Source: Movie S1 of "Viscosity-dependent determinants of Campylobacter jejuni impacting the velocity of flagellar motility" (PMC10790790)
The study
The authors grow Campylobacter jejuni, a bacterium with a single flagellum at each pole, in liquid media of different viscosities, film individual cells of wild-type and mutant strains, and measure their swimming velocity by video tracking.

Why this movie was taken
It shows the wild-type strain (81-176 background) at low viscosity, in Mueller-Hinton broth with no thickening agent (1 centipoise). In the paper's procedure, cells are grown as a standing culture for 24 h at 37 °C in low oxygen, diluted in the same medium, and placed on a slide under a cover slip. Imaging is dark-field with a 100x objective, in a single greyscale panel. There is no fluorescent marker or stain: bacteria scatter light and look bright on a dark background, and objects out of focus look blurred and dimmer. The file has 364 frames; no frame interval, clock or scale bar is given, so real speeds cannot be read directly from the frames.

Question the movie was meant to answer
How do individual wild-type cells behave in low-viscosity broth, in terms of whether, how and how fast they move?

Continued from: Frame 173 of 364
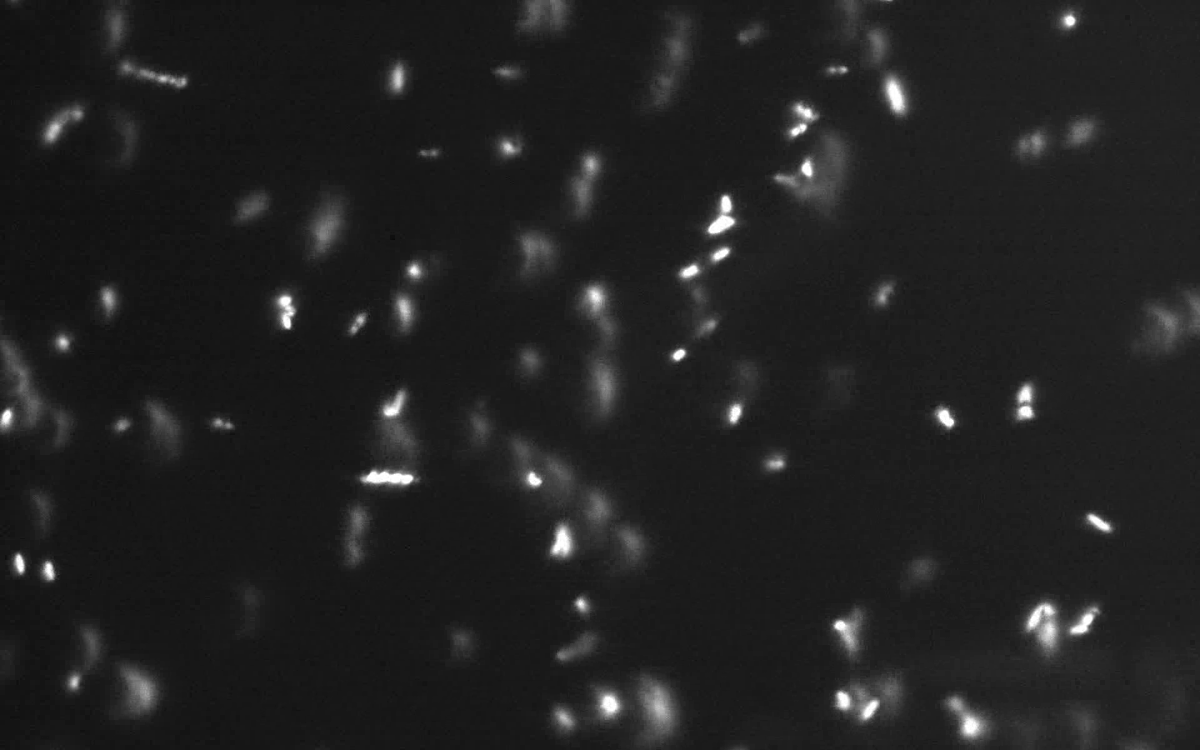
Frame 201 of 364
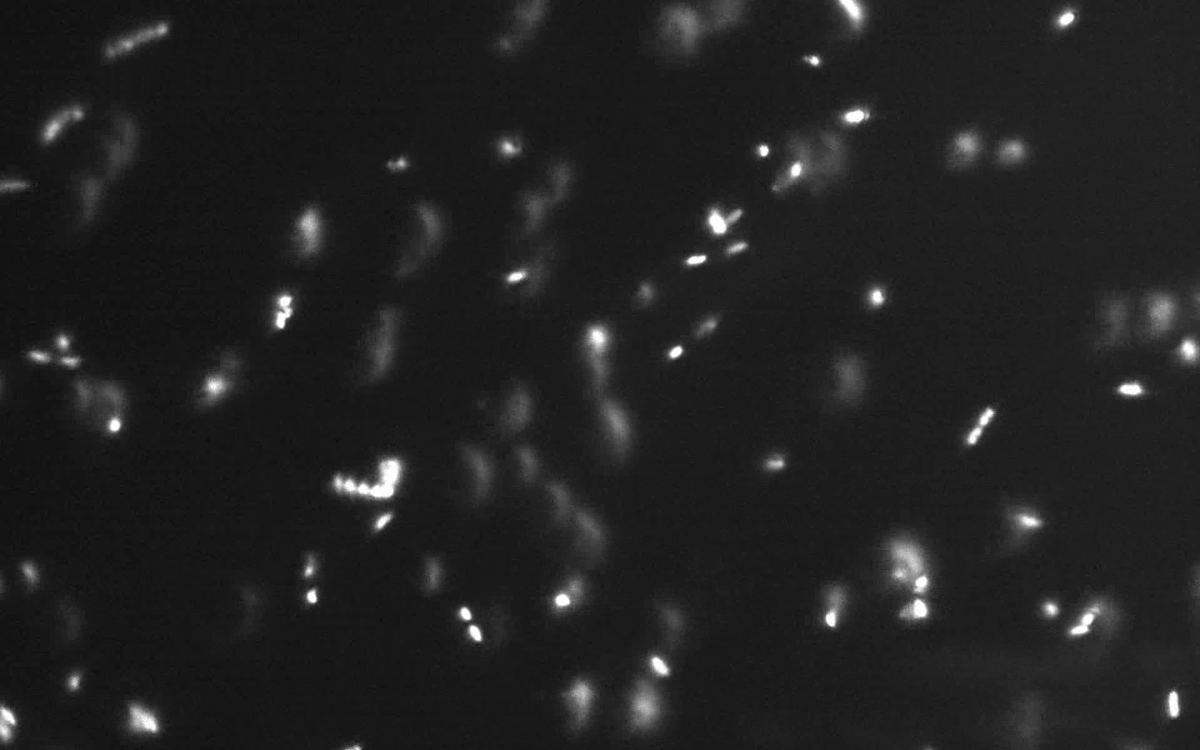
Wild-type cells keep sustained thrust, and an apparent reversal at right resolves into two swimmers. A single cell curves past the two-lobed cell into the lower group, blurring near the end, while another leaves that group and swims back beside its track; both are visible as they pass. Nearby, one cell travels about six body lengths, its axis swinging to stay along its curved path, while a blurred neighbour swims the opposite way for a similar distance.

The two-lobed cell again combines about 40–50° of turning with only about one length of travel. The beaded cell at upper left swings smoothly through roughly 140° in one sense while shifting less than its length, strengthening the case for motor-driven but unbalanced thrust over random drift. The central long cell slides slightly as a shorter body meets or overlaps one end.

The leader and longer follower apparently leave the view, so their possible link stays untested. I see no clear single-cell reversal.

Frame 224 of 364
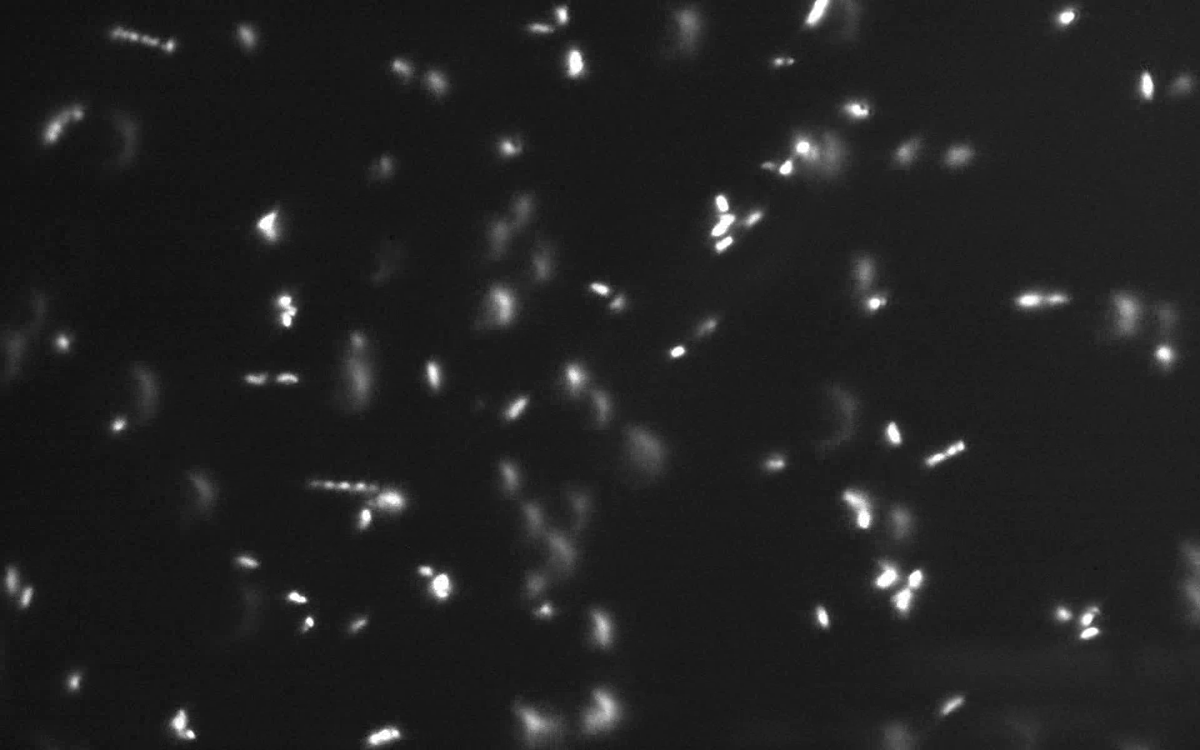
Wild-type cells can carry an end-to-end pair efficiently through thin broth, so two-lobed form alone does not explain poor propulsion. At left, one pair leaves a body that stays put and travels about four pair lengths on a nearly straight path, in fairly even steps with its gap held, probably as an undivided cell with well-aligned thrust. The two-lobed cell at right turns about 30° while moving only about one length, so how its motors or filaments are balanced probably matters more.

A single cell near the bottom edge reverses. It sharpens into focus, curves in over about two body lengths, stops for about a frame near frame 213, then backs away over a similar distance with its axis held, so its other pole leads.

At upper right, a widely spaced pair creeps sideways with its gap kept, its members sharpening and blurring nearly together. A physical link would explain that shared motion through depth; nearby fixed cells stay sharp, so focus drift would not.

The beaded cell at upper left finishes a turn of about 40°, then almost stops, perhaps because a motor paused or the cell touched glass. The central long cell slides endwise a short way.

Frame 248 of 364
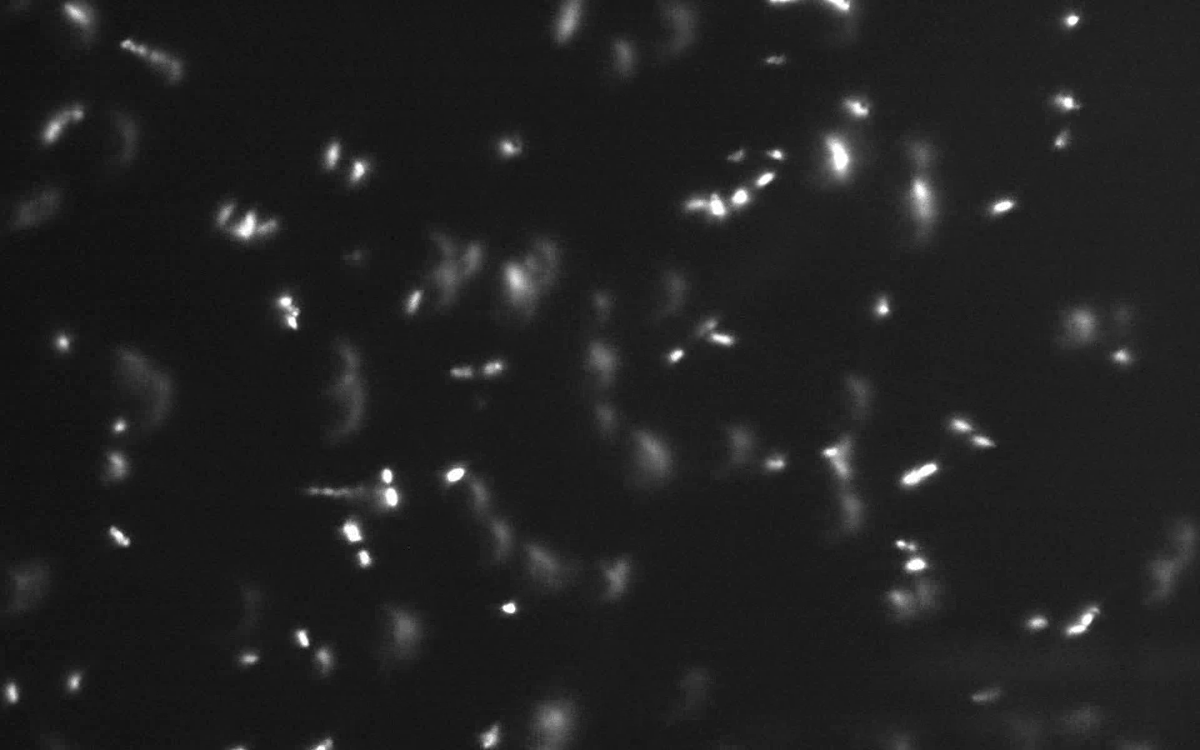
The wild-type cells keep producing steady thrust, which is clearest in one single cell near centre right. It runs about eight body lengths on a gentle curve in nearly even steps, without slowing, as it comes up to two bodies, one of them fixed. The end-to-end pair at left probably continues the run noted earlier, covering about four more pair lengths almost straight with its gap held, so its well-aligned propulsion is sustained.

Reversals are plain here. Near the upper right edge, a fast single cell slows, stops for a few frames around frame 231, and swims back beside its incoming path without turning its body around; it then curves away on a new course. At the bottom edge, a two-lobed body slides into view, stops near frame 225 and backs out along its own axis. Both fit an exchange of roles between the poles, and the first shows how a reversal can redirect a cell.

At far right, what looked like one elongated body separates into a pair that curves away and a single cell that creeps in the opposite direction, so that contact was temporary. The compact upper cluster slowly opens into a line, probably two pre-divisional cells pivoting at a loose contact.

The beaded cell at upper left turns slightly and one end blurs while the other stays sharp, so it is tilting in depth. The two-lobed cell again creeps about one length, now rocking.

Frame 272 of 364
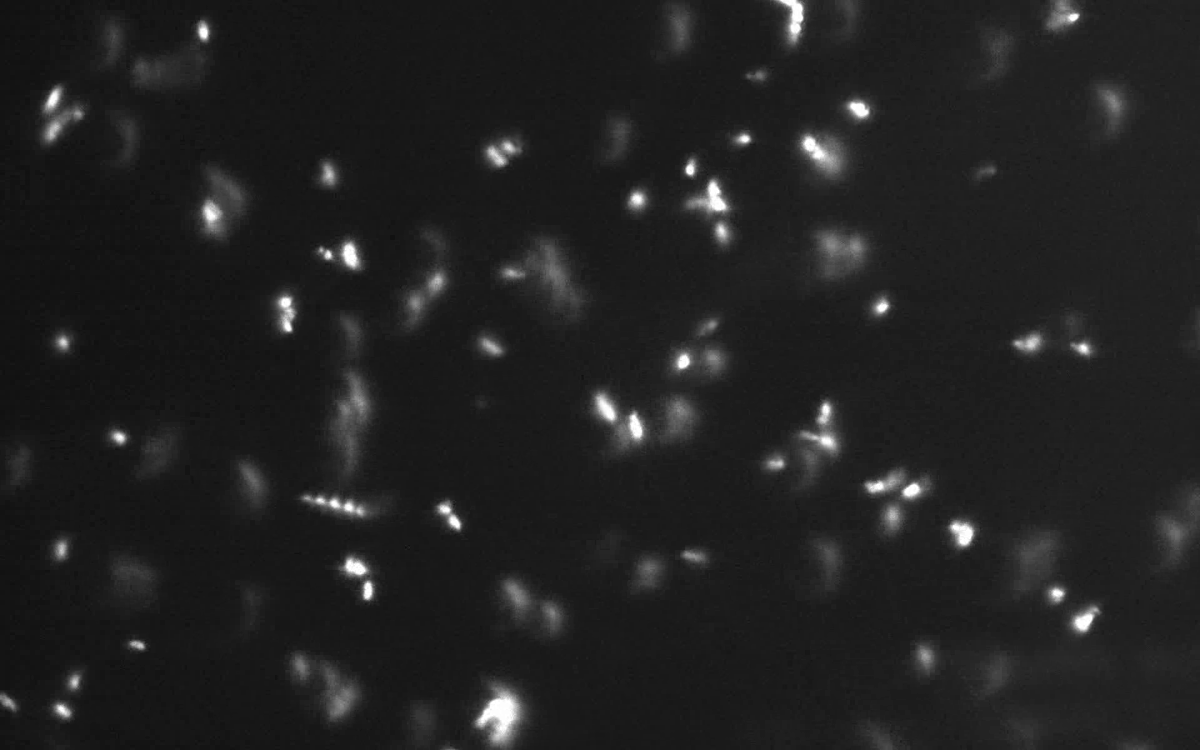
Wild-type cells steer smoothly while keeping steady thrust, and two single swimmers near the centre show this in opposite senses. One passes the end of the long beaded cell and covers about six body lengths, its axis swinging roughly 100° to stay along its path. The other crosses a blurred cell that barely moves and bends the opposite way over four to five lengths. Both are sharp for most of their runs, so unequal thrust or wrapping at the two poles remains a likely cause, though the glass may contribute.

The short pair touching the long cell's right end moves off, keeping its gap until it blurs beside another body. The contact I noted earlier was therefore temporary, and the long cell stays put and only tilts slightly. The beaded cell at upper left blurs along its whole length while fixed neighbours stay sharp, so it leaves the focal plane by weak propulsion or sinking; this further weakens contact with the glass as the reason for its pause.

A two-lobed body enters from the bottom edge, runs two to three lengths while blurring, stops near frame 268 and starts back along the same line. It probably reverses while changing depth, although another blurred body close by leaves some doubt.

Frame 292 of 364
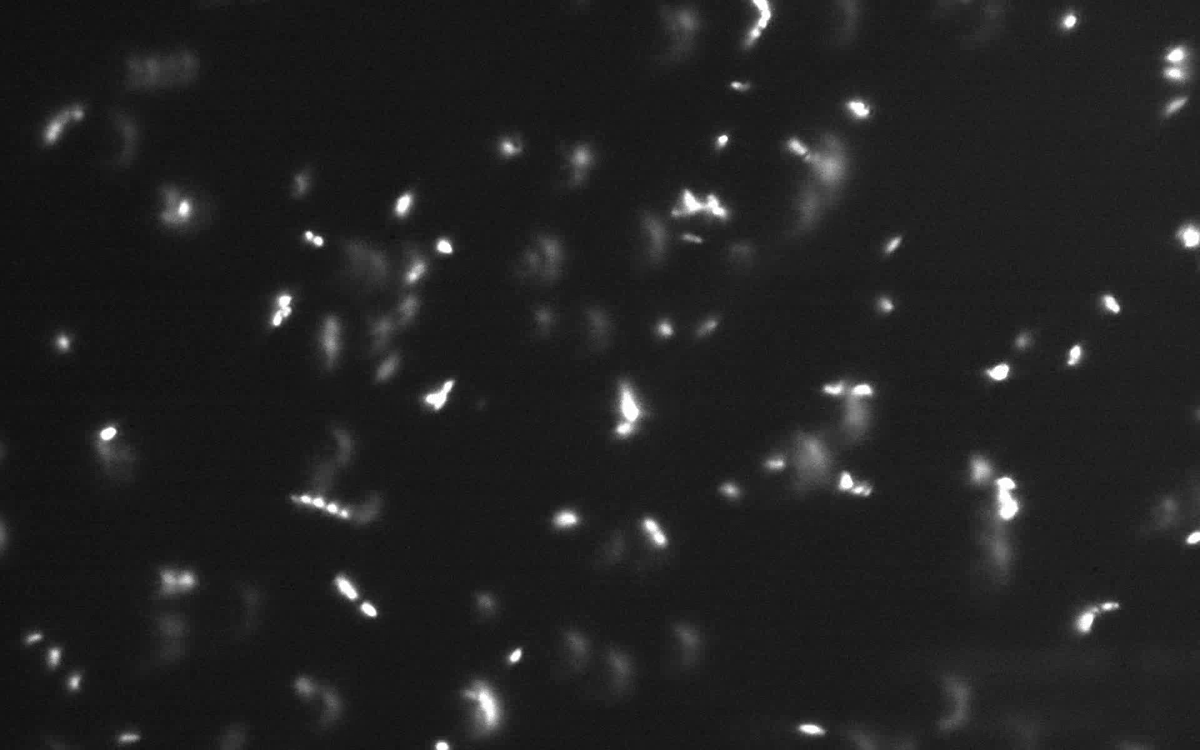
Wild-type cells can drive a joined pair smoothly through depth as well as across the field. Below the compact upper group, an initially blurred two-lobed body runs almost straight along its own axis for four to five lobe spacings, in nearly even steps, and sharpens as it goes. Its gap stays constant while blurred and sharp neighbours hold position, so it has swum into focus under steady, well-aligned thrust, probably as an undivided cell.

A short cell it has just left behaves differently: it stays put, then shifts about two body lengths and edges back by less than one. A brief motor change could do this, but so could drift, so I do not count it as a reversal.

A long blurred form above swings toward upright and appears to lengthen, probably tilting toward the focal plane as it turns. The upper-left beaded cell stays blurred but in place, with faint bands still visible, so it shows no sustained escape or sinking.

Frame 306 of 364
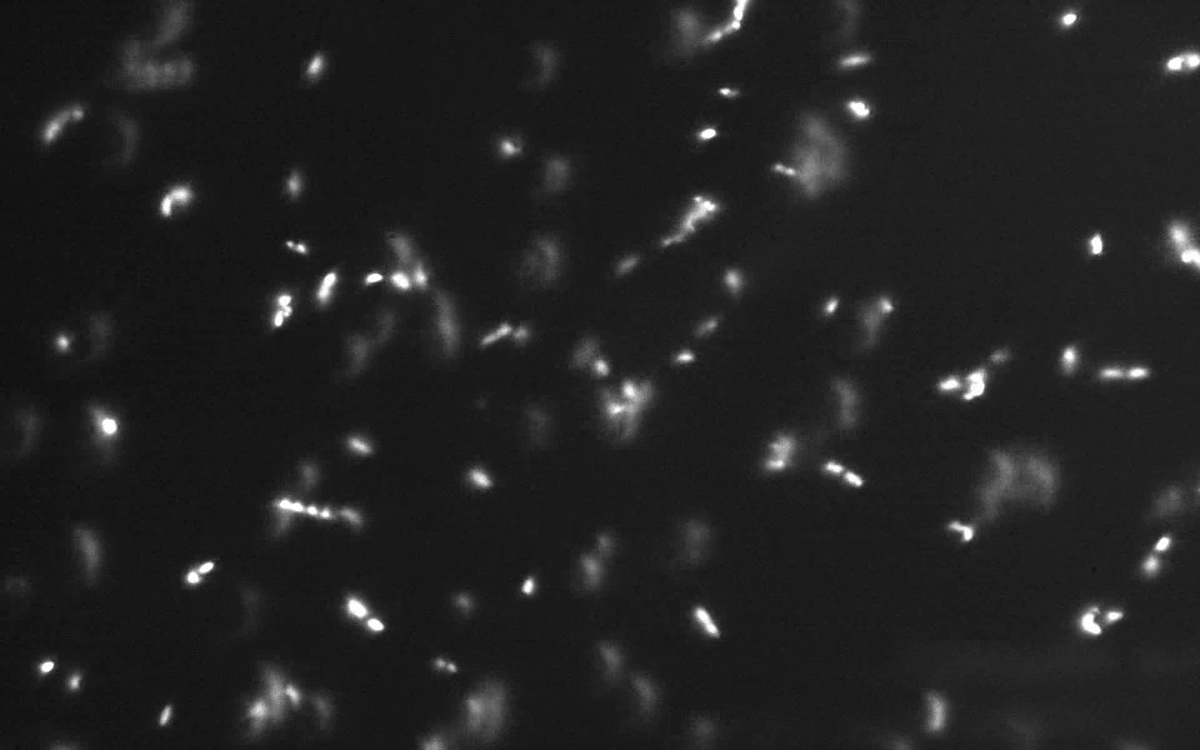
Joined pairs of these wild-type cells hold straighter courses than the curving single cells. One pair at right swims along its axis for roughly four lobe spacings, its lobes staying in line, until it meets a slowly creeping cell. A second enters from the far right going the opposite way, and a two-lobed body below centre advances about three of its lengths. Rotational drag rises steeply with body length, so an undivided cell probably resists turning more when thrust is uneven; earlier curving pairs show this is only a tendency.

Near the centre, two short cells bend in opposite senses. One sharpens into focus and swings its axis by roughly 90°; the other travels more gently, and both steer continuously, without backtracking. A V-shaped body between them separates into a longer and a shorter cell that swim apart, the shorter one blurring, so that contact was temporary.

The central and upper-left beaded cells make little progress. I see no clear reversal.

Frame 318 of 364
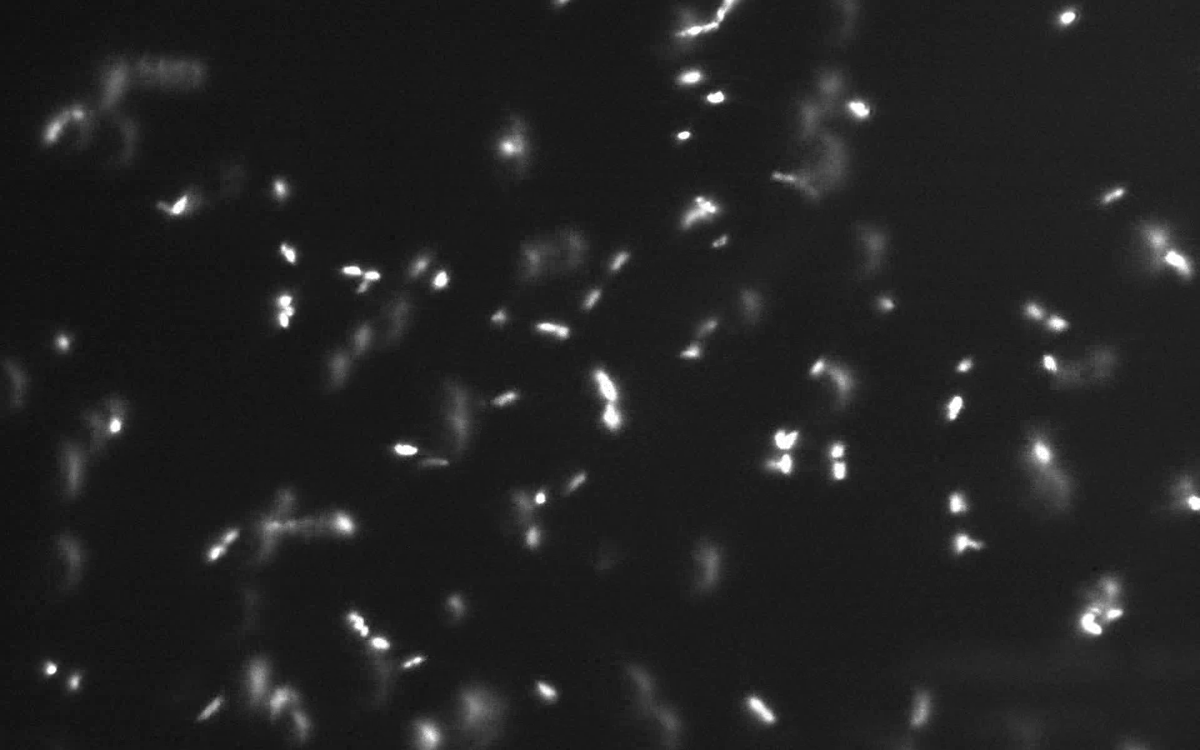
Wild-type cells keep swimming through close encounters. Near the centre, two short cells meet almost head-on, merge in view for a moment and separate, each continuing on its original heading. This is most simply a pass at slightly different depths, though a mutual rebound would look similar. Below centre, an elongated cell advances about three body lengths along its own axis in even steps, so its thrust is steady and well aligned.

A two-lobed cell right of centre swings roughly 60° while barely advancing. This weakens my link between extra length and straight swimming: balance between the two poles probably matters more.

The blurred central cluster resolves into a bright elongated body that pivots about 40°, while a short cell emerges and swims away, bending smoothly. The long beaded cell loses focus along its beads as its far end brightens, so it is probably tilting in depth; slow rotation or drift would suffice. No clear reversal appears.

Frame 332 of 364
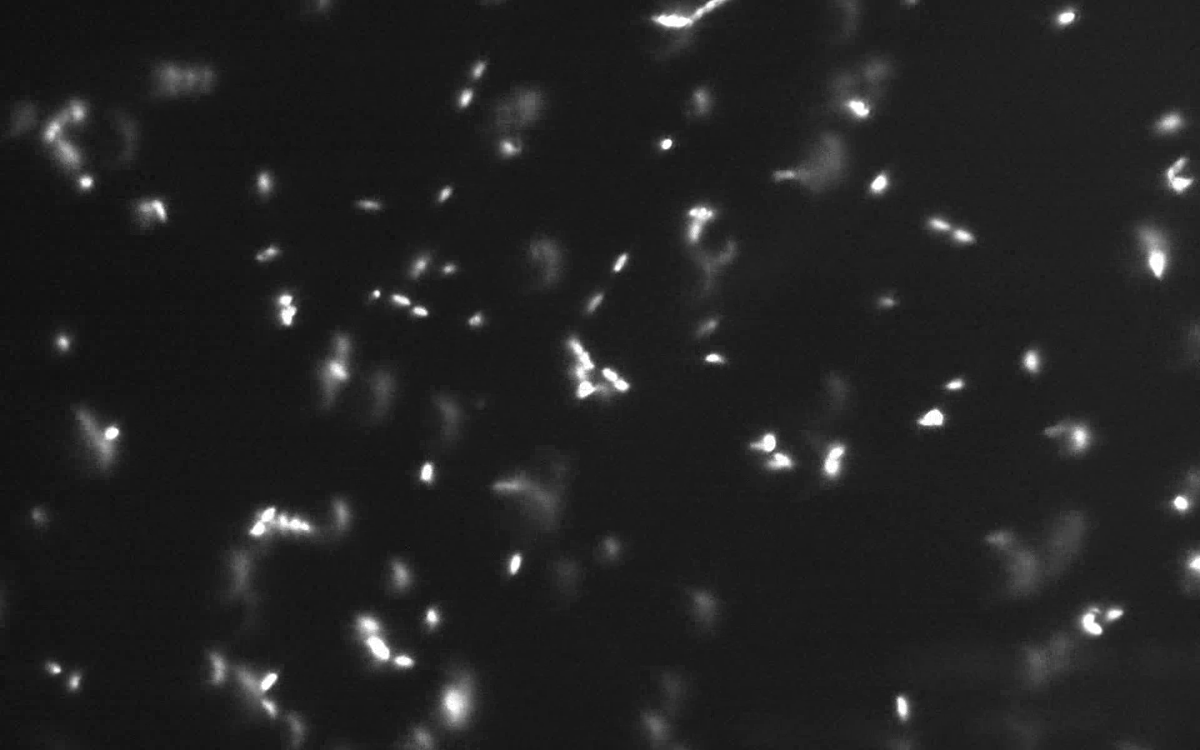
Wild-type cells go on steering steadily in both senses. Two single swimmers near the long beaded cell, both sharp throughout, each cover roughly five body lengths. One bends upward until it crosses a blurred body; the other bends the opposite way, its axis swinging by perhaps 60–70° to follow its path. Differing thrust or wrapping at the two poles still explains this best. At upper right, an end-to-end pair runs about five lobe spacings nearly straight with its gap held, another sign that joined cells can be well propelled.

Another pair swims up to one end of the long beaded cell, then nearly stops there, perhaps because it is obstructed or adheres. The long cell's beads regain focus without net travel, so its earlier blurring was reversible, fitting rocking in depth. A blurred swimmer reaches its other end, so late changes there are not all its own. At centre, an elongated cell joins the bright body and the group reopens, but identities are lost. I see no clear reversal.

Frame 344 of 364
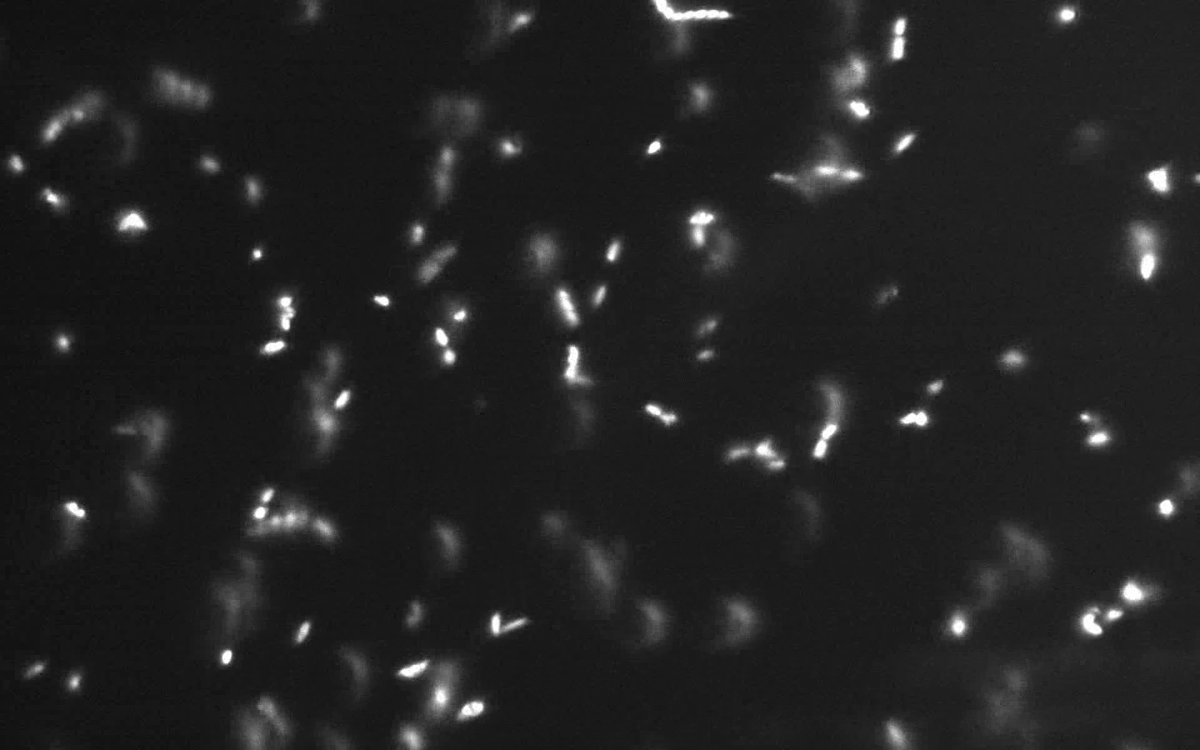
Wild-type cells are still swimming, and a touching pair here again proves temporary. A short cell leaves the breaking-up cluster at lower left, runs four to five body lengths along a smooth arc with its axis following, and reaches a slower cell creeping down. Together they briefly look like one V-shaped body, yet their different speeds and headings show they are separate.

The pair that stopped against the long beaded cell is not held firmly: it creeps and swings past that cell's end, so that its leading lobe now projects beyond it. This favours obstruction or weak contact over firm adhesion. At the beaded cell's other end, the blurred swimmer moves on for about five body lengths, sharpening as it goes, and a second blurred swimmer replaces it; brightening there is therefore largely due to visitors, and the long cell itself barely travels.

An end-to-end pair leaves the central cluster in small, fairly even steps with its gap held, while the upper-right pair continues nearly five lobe spacings to a blurred body, now bending slightly. Joined cells thus differ widely in speed, probably through thrust balance. No clear reversal appears.

